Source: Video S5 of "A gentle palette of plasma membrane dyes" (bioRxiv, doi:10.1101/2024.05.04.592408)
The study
The authors make cyanine dyes that stain the plasma membrane of living cells (PK Mem dyes). Each carries amphiphilic membrane anchors and cyclooctatetraene, a group meant to quench the dye's triplet state. They are compared with MemGlow dyes, which have the same fluorophores and anchors but no cyclooctatetraene, in several cell types and kinds of microscopy.

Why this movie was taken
It is part of the live-cell tests of how dyes and cells behave under prolonged illumination. Neonatal rat cardiomyocytes, which beat in culture, are filmed by wide-field microscopy at high light intensity. Left panel: cells stained with PK Mem 555. Right panel: cells stained with MemGlow 560. Both dyes are shown in orange and mark the plasma membrane; there is no other marker. Recording was at 100 Hz for 3 min, about 18,000 frames; the frame number and a clock (min:s) are printed in each panel. The movie file has fewer frames than the recording. Scale bars 10 µm.

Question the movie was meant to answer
How do the beating of the cells and the membrane fluorescence behave over 3 min of continuous illumination with each dye?

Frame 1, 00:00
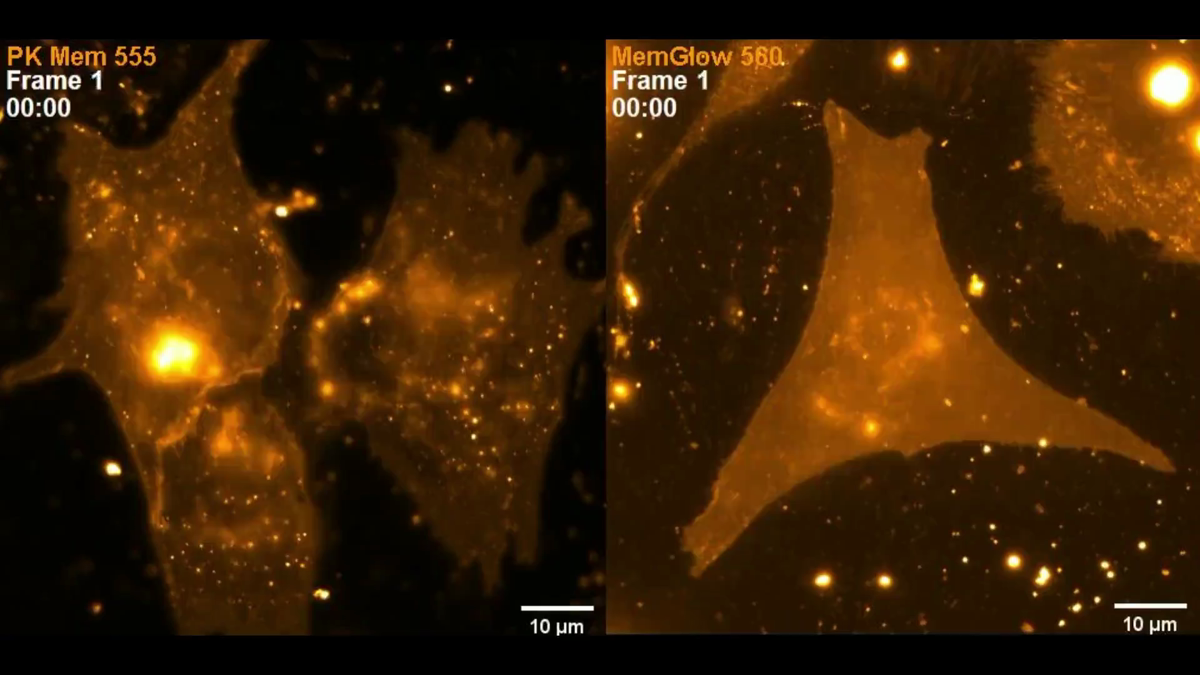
These are neonatal rat heart muscle cells, spread flat on the dish and anchored at their corners, where the contractile apparatus inside pulls against the substrate. In such cells, spontaneous depolarisation of the plasma membrane opens calcium channels, the sarcoplasmic reticulum releases more calcium, myofibrils shorten, and pumps and exchangers clear the calcium so the cell relaxes. The stained membrane is therefore the layer that starts and resets each beat. It is also where light could do harm: excited dye can enter a triplet state and pass energy to oxygen, and the resulting singlet oxygen can oxidise nearby lipids, channels and pumps. Cyclooctatetraene in PK Mem 555 should drain that triplet state; MemGlow 560 lacks it. The test is whether rhythm, cell shape and membrane signal last.

At the start, both sets of cells look intact, with continuous membrane staining, extended corners and no obvious blebs or collapse. The PK Mem cells lie close together, two meeting along a brighter border where membranes probably overlap; the central MemGlow cell is a taut, concave-sided triangle, largely separate from its neighbours. Puncta and patches around the nuclear region probably include internalised dye, although wide-field imaging superimposes surface folds. Beating cannot be judged from one frame.

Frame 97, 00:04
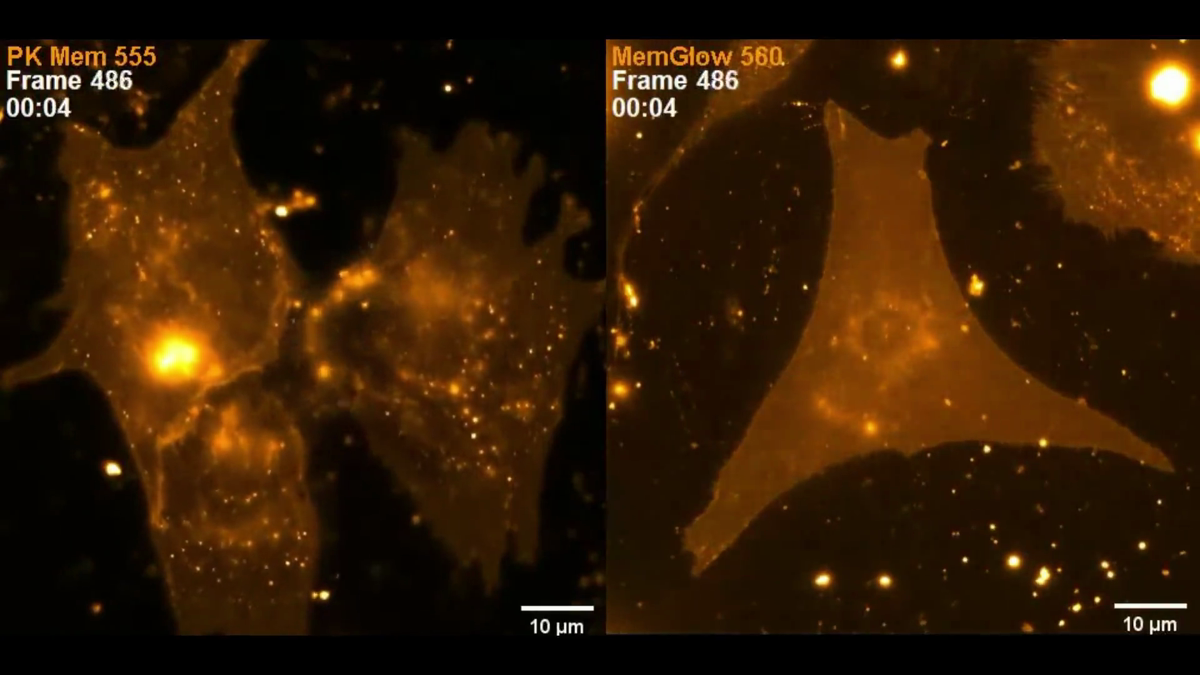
The PK Mem cells are beating. In the right-hand cell, puncta and the bright fold beside the nuclear region swing back and forth by up to about 1.7 µm within these few seconds, while the outer corners hold and debris on the glass stays still. The neighbouring cell below moves its puncta by over half a micron too. Myofibril shortening between fixed adhesions would pull the interior this way. The MemGlow triangle also moves, but far less: patches beside its nucleus shift reversibly by a few tenths of a micron while its edges hold. Because it is separate from its neighbours, this is probably its own weak contraction.

The MemGlow-stained membrane is already losing working fluorophores, most likely to photobleaching: the triangular cell dims steadily over about five seconds while its outline stays intact. Dye leaving the membrane or being internalised would probably be slower, and the perinuclear signal does not brighten in exchange. The PK Mem cells fade less, as expected if cyclooctatetraene drains the triplet state, though this comparison does not measure singlet oxygen or damage.

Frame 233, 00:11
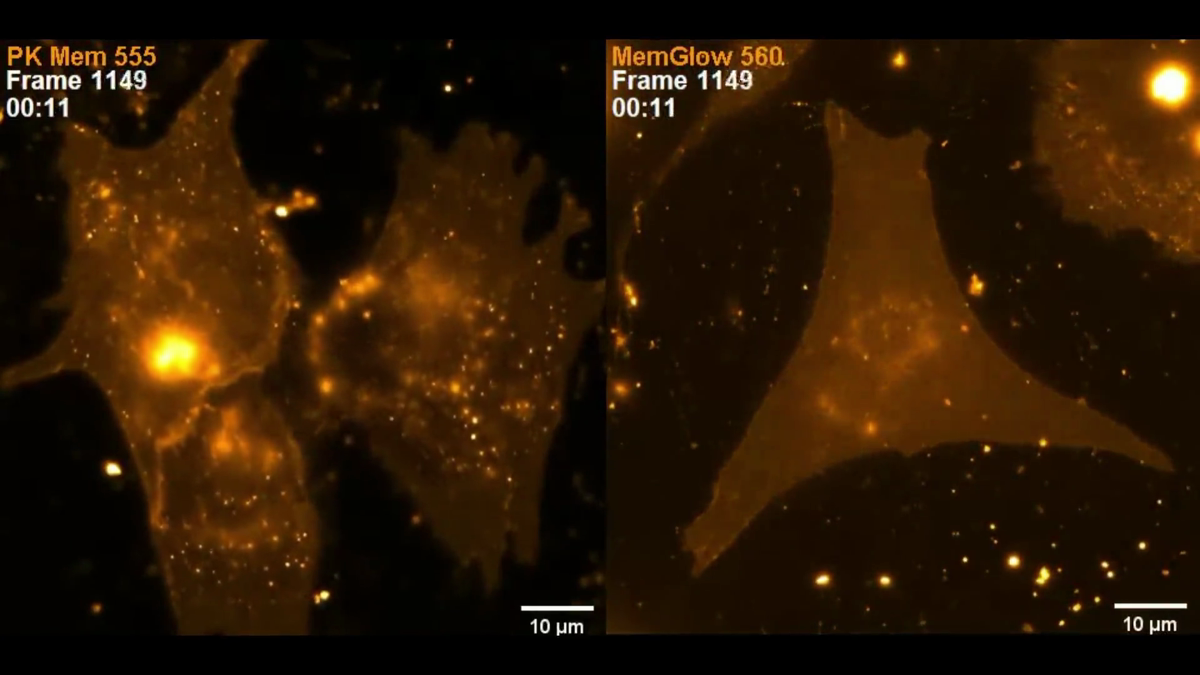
The PK Mem cells keep beating, and they move together. The right-hand cell's fold and puncta swing by well over a micron and return, and the puncta of the lower cell rise and fall in step with them. The border between the two left-hand cells follows the same pace. Electrical coupling or simple mechanical pulling between touching cells could keep them together. At samples a third of a second apart the swings peak about every two and a half seconds, but faster beats could masquerade as slower ones, so this is only a lower limit on the rate.

The MemGlow triangle also keeps up its small reversible shifts. Two patches on opposite sides of its nuclear region move together by about a third of a micron, while the concave edges and corners stay put. Weak shortening inside a firmly anchored cell would look like this. Its membrane keeps losing fluorophores, the lamella and perinuclear patches dimming in parallel, which fits photobleaching better than endocytosis; any fresh dye from the medium does not replace it fast enough. The PK Mem membranes fade less, so their puncta and borders stay easy to follow.

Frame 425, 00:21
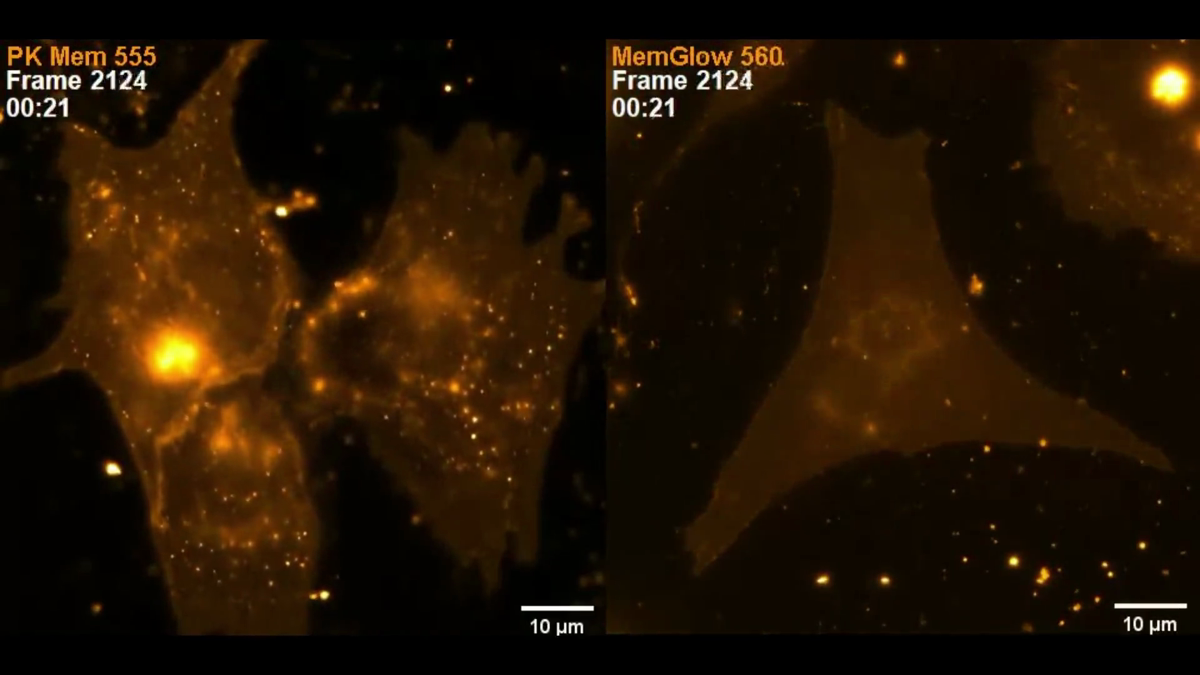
The PK Mem cells continue to beat at full strength. The right-hand cell's inner margin and attached puncta swing by up to about two microns toward and away from the neighbouring cells, while the far edge stays anchored. The gap between the cells narrows and widens with each cycle, either because this cell shortens and recoils or because a neighbour pulls on it; the left-hand cells' shared border swings too.

The MemGlow triangle still makes small reversible movements around its nuclear region, about a quarter to a third of a micron and slightly smaller than at the start. They show that this cell, too, is contracting weakly, unless a hidden contact tugs on it. Its membrane loses signal smoothly, with no sudden step. Membrane rupture or detachment would probably change the cell's shape, but the three corners and concave edges hold without blebs. The lamella and the oval of signal around the probable nucleus both fade. That oval is probably dye in perinuclear endosomes or other internal membranes, so internalised dye seems to bleach too. The spread neighbour also dims, while the PK Mem membranes lose much less.

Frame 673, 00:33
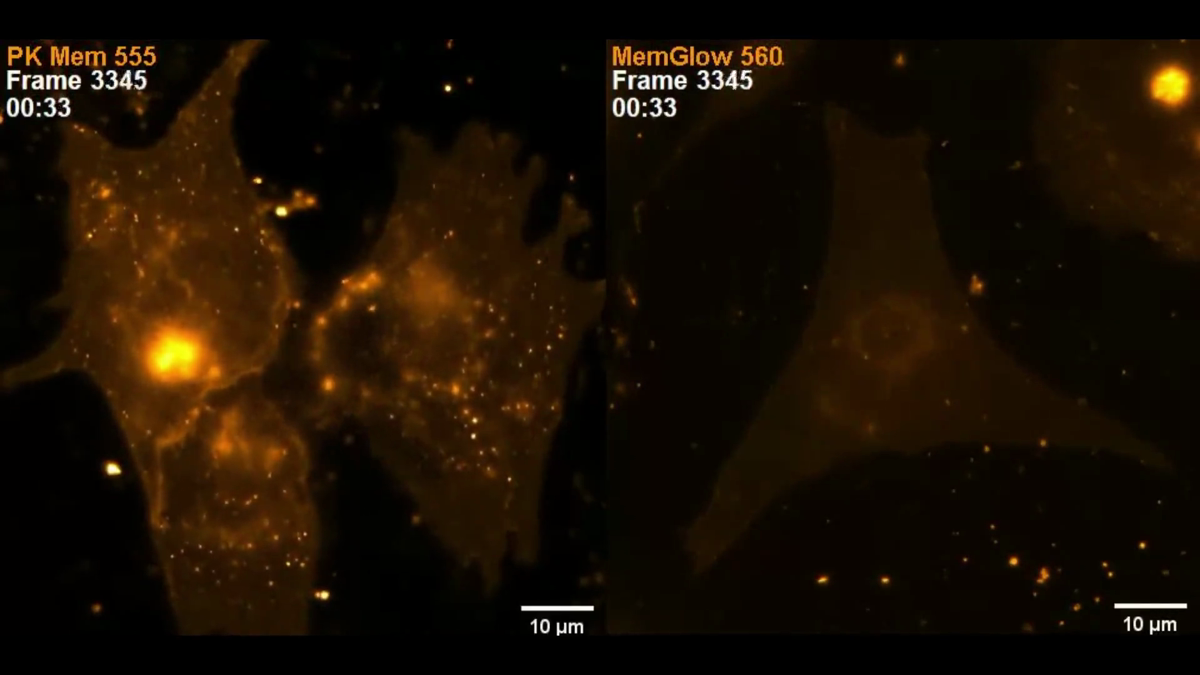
The PK Mem cells are still beating after half a minute of light, with no visible loss of strength. The right-hand cell's inner margin and attached puncta swing by well over a micron and return again and again, while the far edge holds. Repeated return fits cyclic shortening and elastic recoil, not slow spreading toward a neighbour. The border between the left-hand cells keeps moving by about half a micron.

The MemGlow cell keeps bleaching, and the small movements around its nuclear region shrink to about 0.2 µm and become hard to tell from noise by the end. Weaker contraction is possible, but a fading image also hides small shifts, so failure of its beat is not shown. Its lamella is now faint, and the perinuclear signal, dimmer too, stands out as a smoother ring. The ring may hold internal-membrane dye that bleaches more slowly, or autofluorescence around the nucleus may be showing through. The ring does not brighten, so transfer from the surface is not needed. The cell stays spread, with no blebs, so gross membrane failure is not shown.

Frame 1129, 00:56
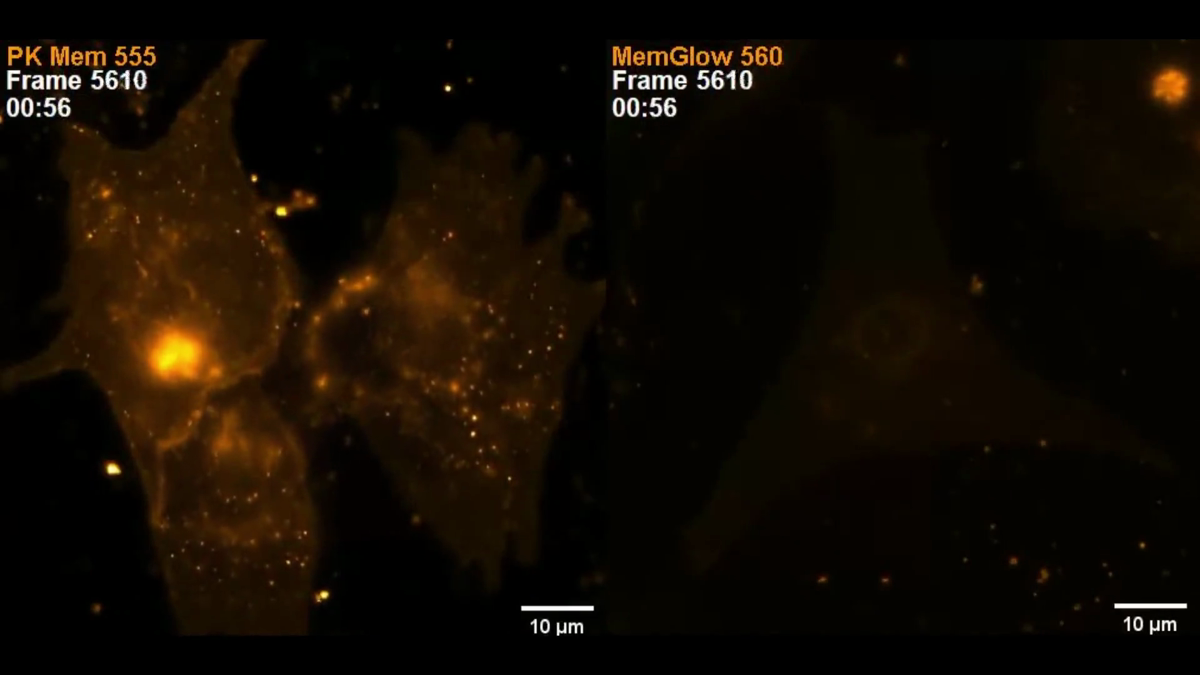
The PK Mem cells are still beating after almost a minute of light, but they have begun to relax less completely. The right-hand cell's inner margin swings by over a micron toward the adjoining cells and back while its outer edge holds, and the left-hand cells' border swings by nearly as much. From about 00:40, however, the average positions creep. Puncta above and below the middle of the right-hand cell draw roughly 0.3 µm closer together, and puncta in the left-hand cells also shift inward, while debris on the glass stays fixed. Resting tension is therefore probably rising, as happens when calcium is not fully cleared between beats or energy supply falls behind. Toward the end, the right-hand and lower cells no longer move in step. PK Mem membranes have lost about half their signal, but borders and puncta remain clear: bleaching is slowed, not abolished.

The MemGlow cell has lost most of its membrane signal. A ghost of the triangle and the perinuclear ring survives, probably as slow-bleaching internal dye or autofluorescence. Its spread neighbour has almost vanished. The outline remains fixed and bleb-free, so the loss still fits photobleaching, but too little signal is left to follow weak beats.

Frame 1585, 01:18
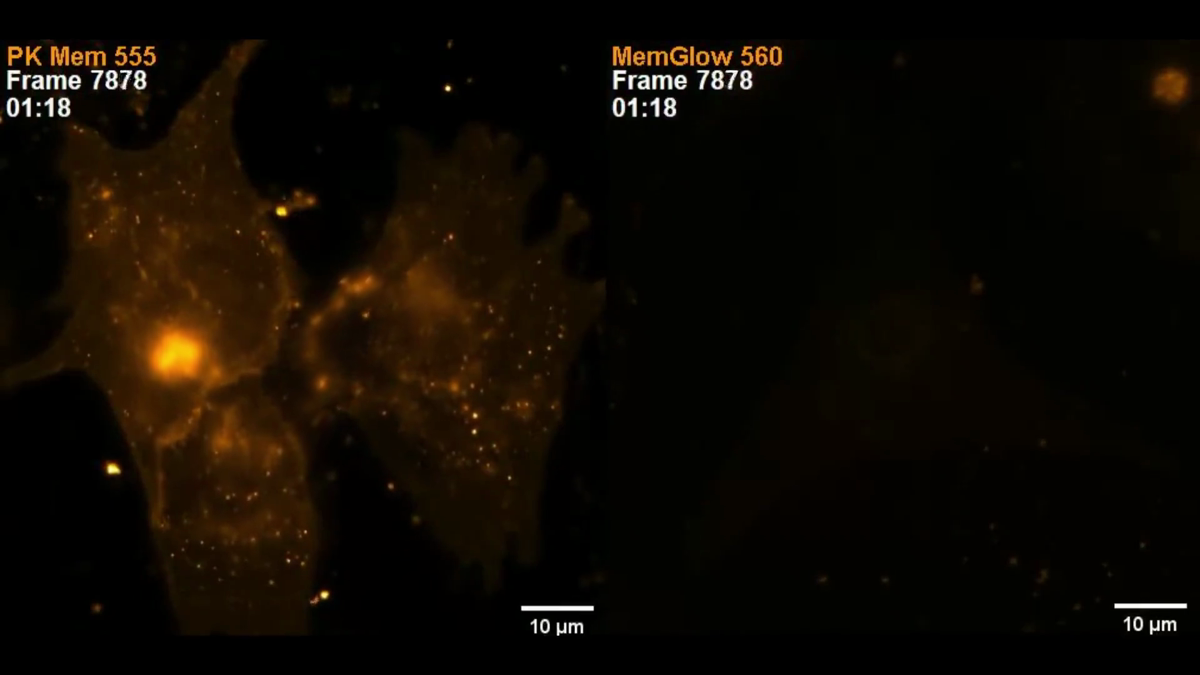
The PK Mem cells keep beating throughout, but each beat is smaller. The right-hand cell's inner swing falls from about one and a half microns to well under one, and the left-hand cells' border loses about half its travel. The rhythm has not thinned out: swings still follow each other at least every second or two, so contractions are weakening, not becoming rare. The right-hand and left-hand cells swing out of step for most of this interval, so coupling no longer holds them to one pace. Meanwhile the interiors keep settling inward, the right-hand cell's puncta drawing together by another 0.4 µm or so while its edges hold. Smaller beats on top of shortened rest suggest incomplete relaxation, probably from calcium overload or failing energy supply. Whether light is the cause is not shown.

The PK Mem cells keep their stain and attachments with only modest further dimming, and show no blebs.

The MemGlow-stained membrane has almost run out of working fluorophores. The triangle and its perinuclear ring fade nearly to background over 22 seconds, without a sudden drop. Since the ring goes too, stable autofluorescence is a weaker explanation; slowly bleaching internal dye fits better. The membrane no longer reports whether this cell beats, rests or is damaged.

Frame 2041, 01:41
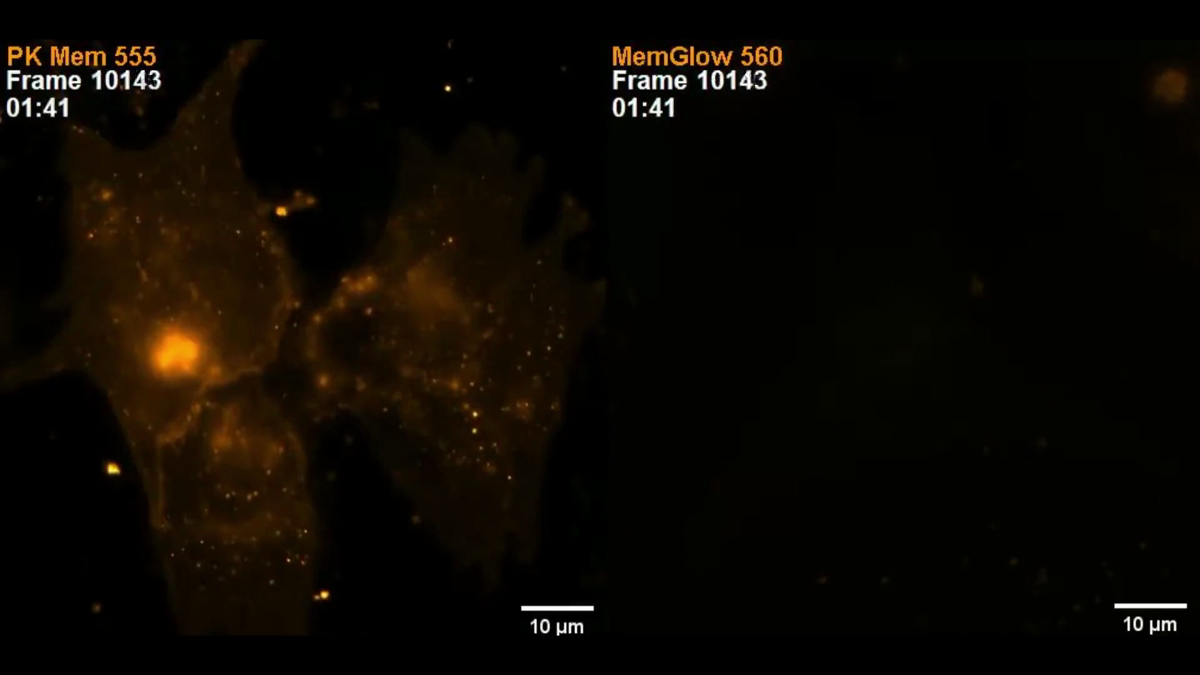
The PK Mem cells beat ever more weakly and then stop. In the right-hand cell, the inner fold and puncta still swing about once a second or faster, but the excursion shrinks from about 0.6 µm to 0.4 µm and ends at about 01:32. The border between the left-hand cells carries on with twitches of about 0.2 µm and fades more gradually. Beats therefore fail by losing strength while the rhythm persists, which points to contraction or relaxation failing before pacemaking does. The interiors have also settled inward. Puncta on either side of the right-hand cell's middle now lie about 1 µm closer over a 25 µm span than in the first 40 seconds, shorter than any sampled beat made them, while its outer edges stay anchored. That is a mild sustained contracture, probably from calcium that is no longer cleared or from falling ATP. Adult rat heart cells overlit with mitochondrial dyes also contract irreversibly (PMC8161535), but nothing here separates dye, light and chance.

PK Mem surface signal and the bright perinuclear mass dim together, with continuous borders and no blebs. The MemGlow triangle and its ring are essentially gone, and even clumps beside it dim, which fits bleaching but leaves that cell's condition unknown.

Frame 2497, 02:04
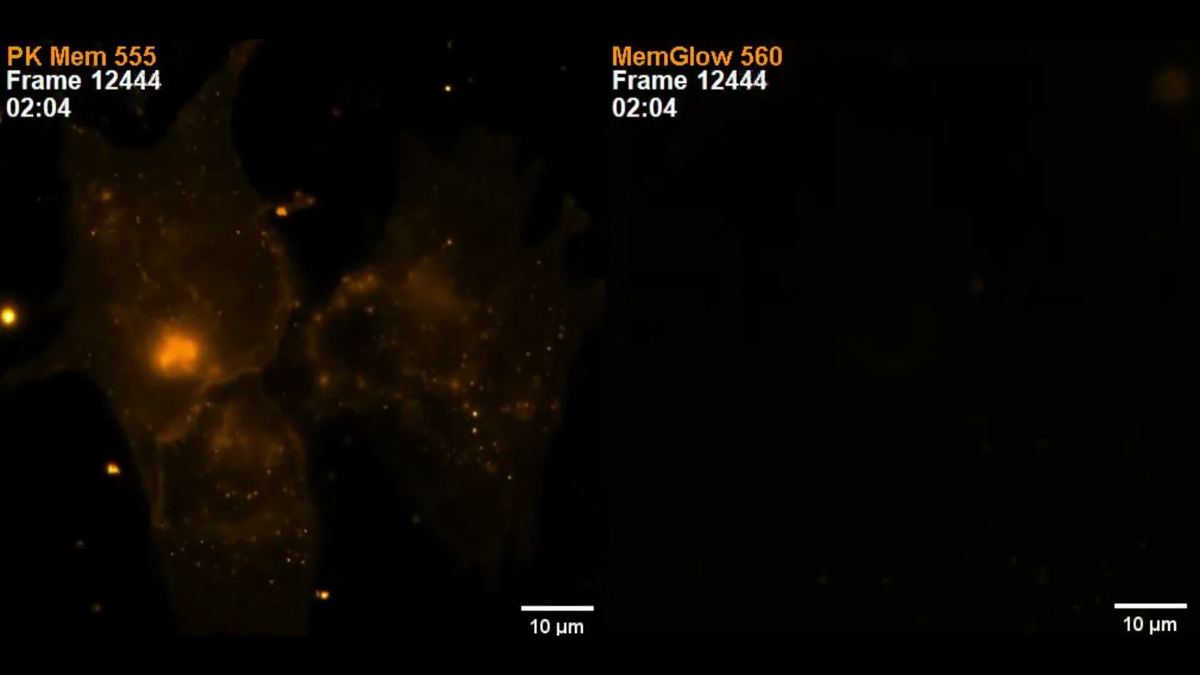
The PK Mem cells have stopped beating and stay slightly shortened. The last faint twitches, at the border between the left-hand cells, die away within the first few seconds. After that the right-hand cell's inner margin, fold and puncta hold their places from one sample to the next, a third of a second apart; a swing of a third of a micron would still show, so skipped beats cannot explain the stillness. The interior puncta do not spring back to where they sat when the cells were beating; if anything they creep inward by another tenth of a micron. A spontaneous pause would normally let a heart cell relax to its resting length, so a held shortening fits sustained contracture better. Light damage to channels, calcium handling or mitochondria could cause this, but no unlit or unstained cell is shown. The outlines stay spread, with continuous borders and no blebs, so contraction has failed without gross membrane failure.

PK Mem signal continues its slow, even decline, most visibly in the thin lamellae. The bright body appearing beside the left-hand cell's process is probably a floating, less-bleached particle coming into view. The MemGlow cells remain unreadable.

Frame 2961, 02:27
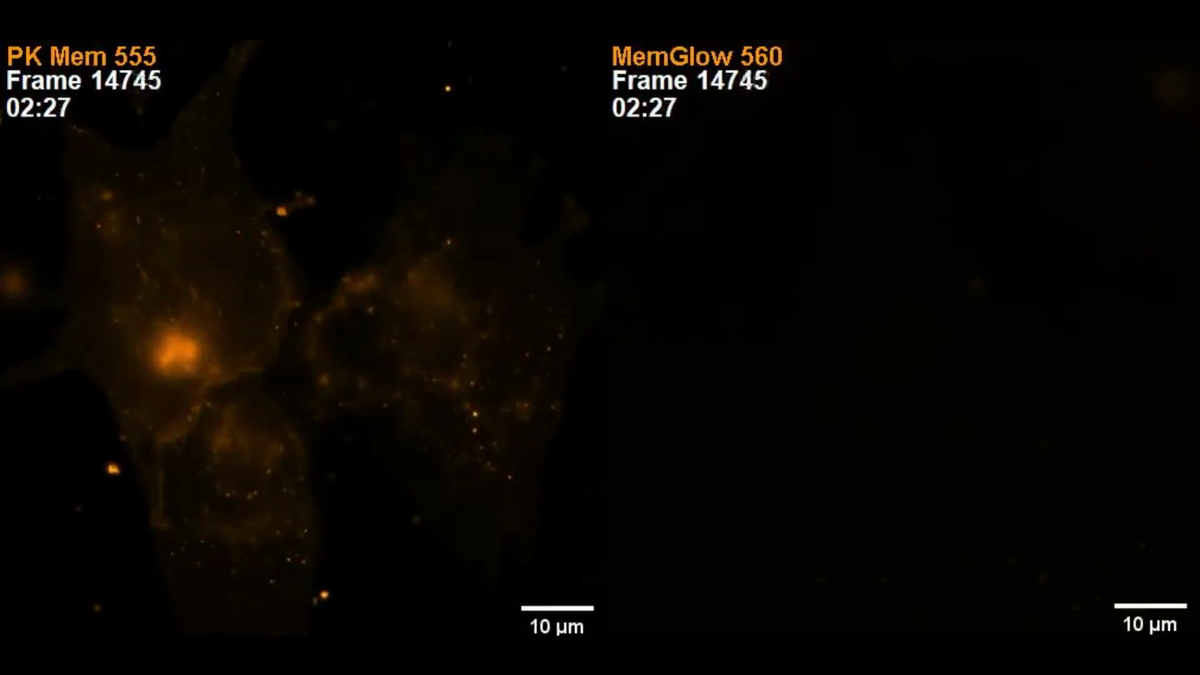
The PK Mem cells remain at a standstill in their shortened state. The right-hand cell's inner fold and puncta, and the border between the left-hand cells, do not move from sample to sample, and no beat interrupts the stillness. The interior puncta stay drawn together by about a micron compared with the beating cells, and do not relax. Severe calcium overload or loss of ATP typically holds heart cells in contracture; here the shortening is only a few per cent, probably because strong adhesions at the edges resist it, so the spread outline hides it. Whether light or dye brought this on is not shown.

PK Mem 555 keeps bleaching slowly. The right-hand cell's thin lamella is nearly lost against background, so subtle edge retraction there would be hard to see, while the thicker perinuclear region and puncta, which started brighter, remain readable. The bright body outside the left-hand cell drifts and blurs away, supporting a floating particle. The MemGlow cells still report nothing about their condition.

